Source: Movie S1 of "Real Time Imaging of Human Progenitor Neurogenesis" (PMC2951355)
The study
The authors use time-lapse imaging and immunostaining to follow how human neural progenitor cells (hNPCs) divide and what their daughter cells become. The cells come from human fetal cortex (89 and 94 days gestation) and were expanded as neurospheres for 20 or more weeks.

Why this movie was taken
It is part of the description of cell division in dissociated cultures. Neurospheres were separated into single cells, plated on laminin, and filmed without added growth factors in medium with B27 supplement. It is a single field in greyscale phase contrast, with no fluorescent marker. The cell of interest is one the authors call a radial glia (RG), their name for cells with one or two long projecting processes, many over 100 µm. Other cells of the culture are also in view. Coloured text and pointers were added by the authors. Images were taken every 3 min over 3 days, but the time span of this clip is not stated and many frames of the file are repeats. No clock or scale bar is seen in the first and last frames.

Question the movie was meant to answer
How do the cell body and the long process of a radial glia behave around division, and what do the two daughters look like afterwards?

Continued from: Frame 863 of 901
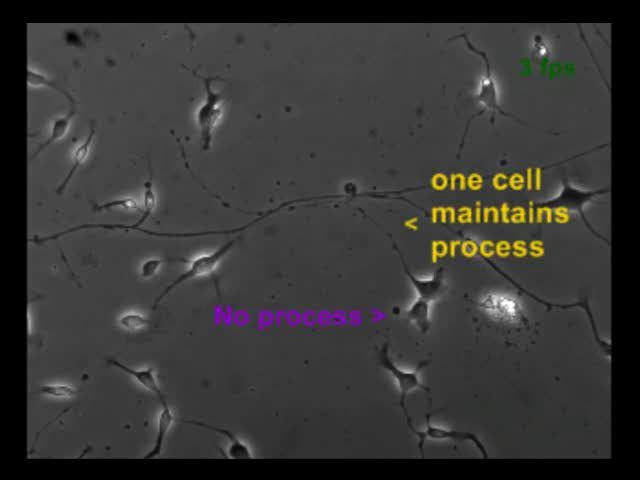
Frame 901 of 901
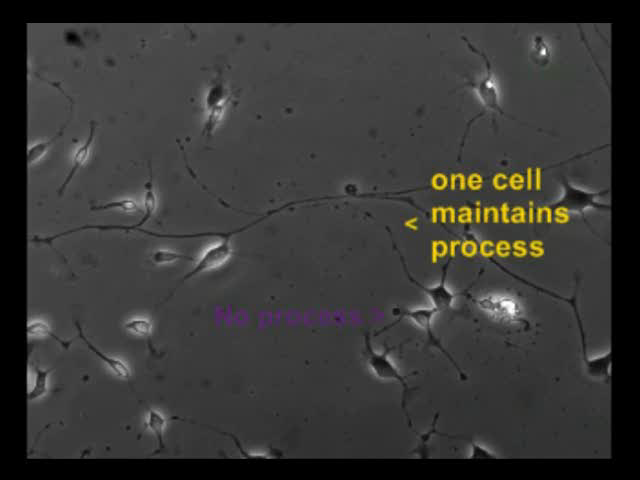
The sister that inherited no process now builds its own. It first spreads with only short stubs, then two of them lengthen: one meets the process of a neighbouring daughter of the lower division, while the longer one runs directly away from the old process and ends in a dark, growth-cone-like swelling. Microtubule extension behind an actin-rich tip is probably responsible. The upper daughter keeps the inherited process, which stays thin and beaded and draws back only slightly at its distal end, and adds fresh branches, one of which reaches the small bipolar cell on its supporting process, on the way toward the smooth fibre. The somata shift slightly apart but stay close. A radial glia-like outline can therefore be inherited or rebuilt soon after mitosis; fate remains unresolved.

The spindle-shaped cell draws its soma up to the fibre and becomes brighter and plumper, while the fibre kinks at the contact, consistent with pulling. It has not cleaved. Its trailing process briefly meets a small cell's broad protrusion, then thins as that contact ends. At lower left, two touching bipolar cells part.

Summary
Human cortical progenitors on laminin keep extending processes, migrating and dividing despite growth factor withdrawal. Frames 1–609 are a first pass. By frame 621 the movie has returned to a pre-division stage and shows the images of frames 455–549 again, three times more slowly, to frame 901. The replay is therefore the same division, not a second example. Repeated frames and changing playback speed rule out reliable hours.

The radial glia's tip reaches a neighbouring smooth fibre (by frame 47), grows along it (129 to about 320), then crosses it and leaves onto open laminin (329–437), suggesting optional contact guidance. A dark cell's process briefly meets it (about 487–505; replayed around 713–771). The rounded soma then travels up the process and cleaves while the far process stays extended, though thinner and beaded (517–539; replayed about 801–863). The daughters flatten and grow new processes (539–601; early part replayed 863–901).

Short-process progenitors instead withdraw their branches, round, cleave and regrow them (77–155, 339–365, 479–519, 557–601). Adhesion and bundled microtubules probably stabilise long shafts, while actin-rich protrusions turn over faster.

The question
The movie answers the shape question clearly for one radial glia, but generality and fate not at all. The soma enters view already rounded, moves up the process by about seven of its own diameters, shortening its near part, and cleaves; the distal process persists and its tip shifts by less than one soma diameter. The daughters form side by side with the process entering between them, then pivot, and the upper one keeps it and adds branches. Its sister starts with none, as the authors label it, but soon grows a long one pointing away (863–901). By frames 601–609 both look radial glia-like. Soma behaviour before entry is unseen, and phase contrast cannot identify either daughter's type; in human basal radial glia, inheriting the process does not predict fate [PMC11098750].

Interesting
First, the lower multipolar cell's single sphere breaks into three lobes that spread as three bodies (505–519; replayed 763–863). This looks like tripolar mitosis, perhaps producing aneuploid cells after long expansion. I am confident about the three bodies, less so that each has a nucleus. Live chromatin and centrosome labels, then karyotyping, would test it.

Second, the radial glia's soma jumps up its process without surrounding tissue (517–535; replayed about 801–855), while its tip barely moves. The jump resembles that of outer radial glia, which also jump and divide in dissociated culture and need myosin II to do so [PMC7467727], so it may be cell-intrinsic. The movement is clear; the mechanism here is a guess. Myosin II inhibition, microtubule disruption or cutting the distal process would help separate motors from anchoring.

Third, the sister regrows its main process opposite to the inherited one (863–901; also 539–607). In fetal tissue the second daughter instead grows its fibre along its sister's [PMC5290330]. Here it might retain a polarity axis, or avoid its twin. The direction is clear, but one division could be chance. Measuring regrowth angles across many divisions, with centrosome labelling and separated sisters, would test this.

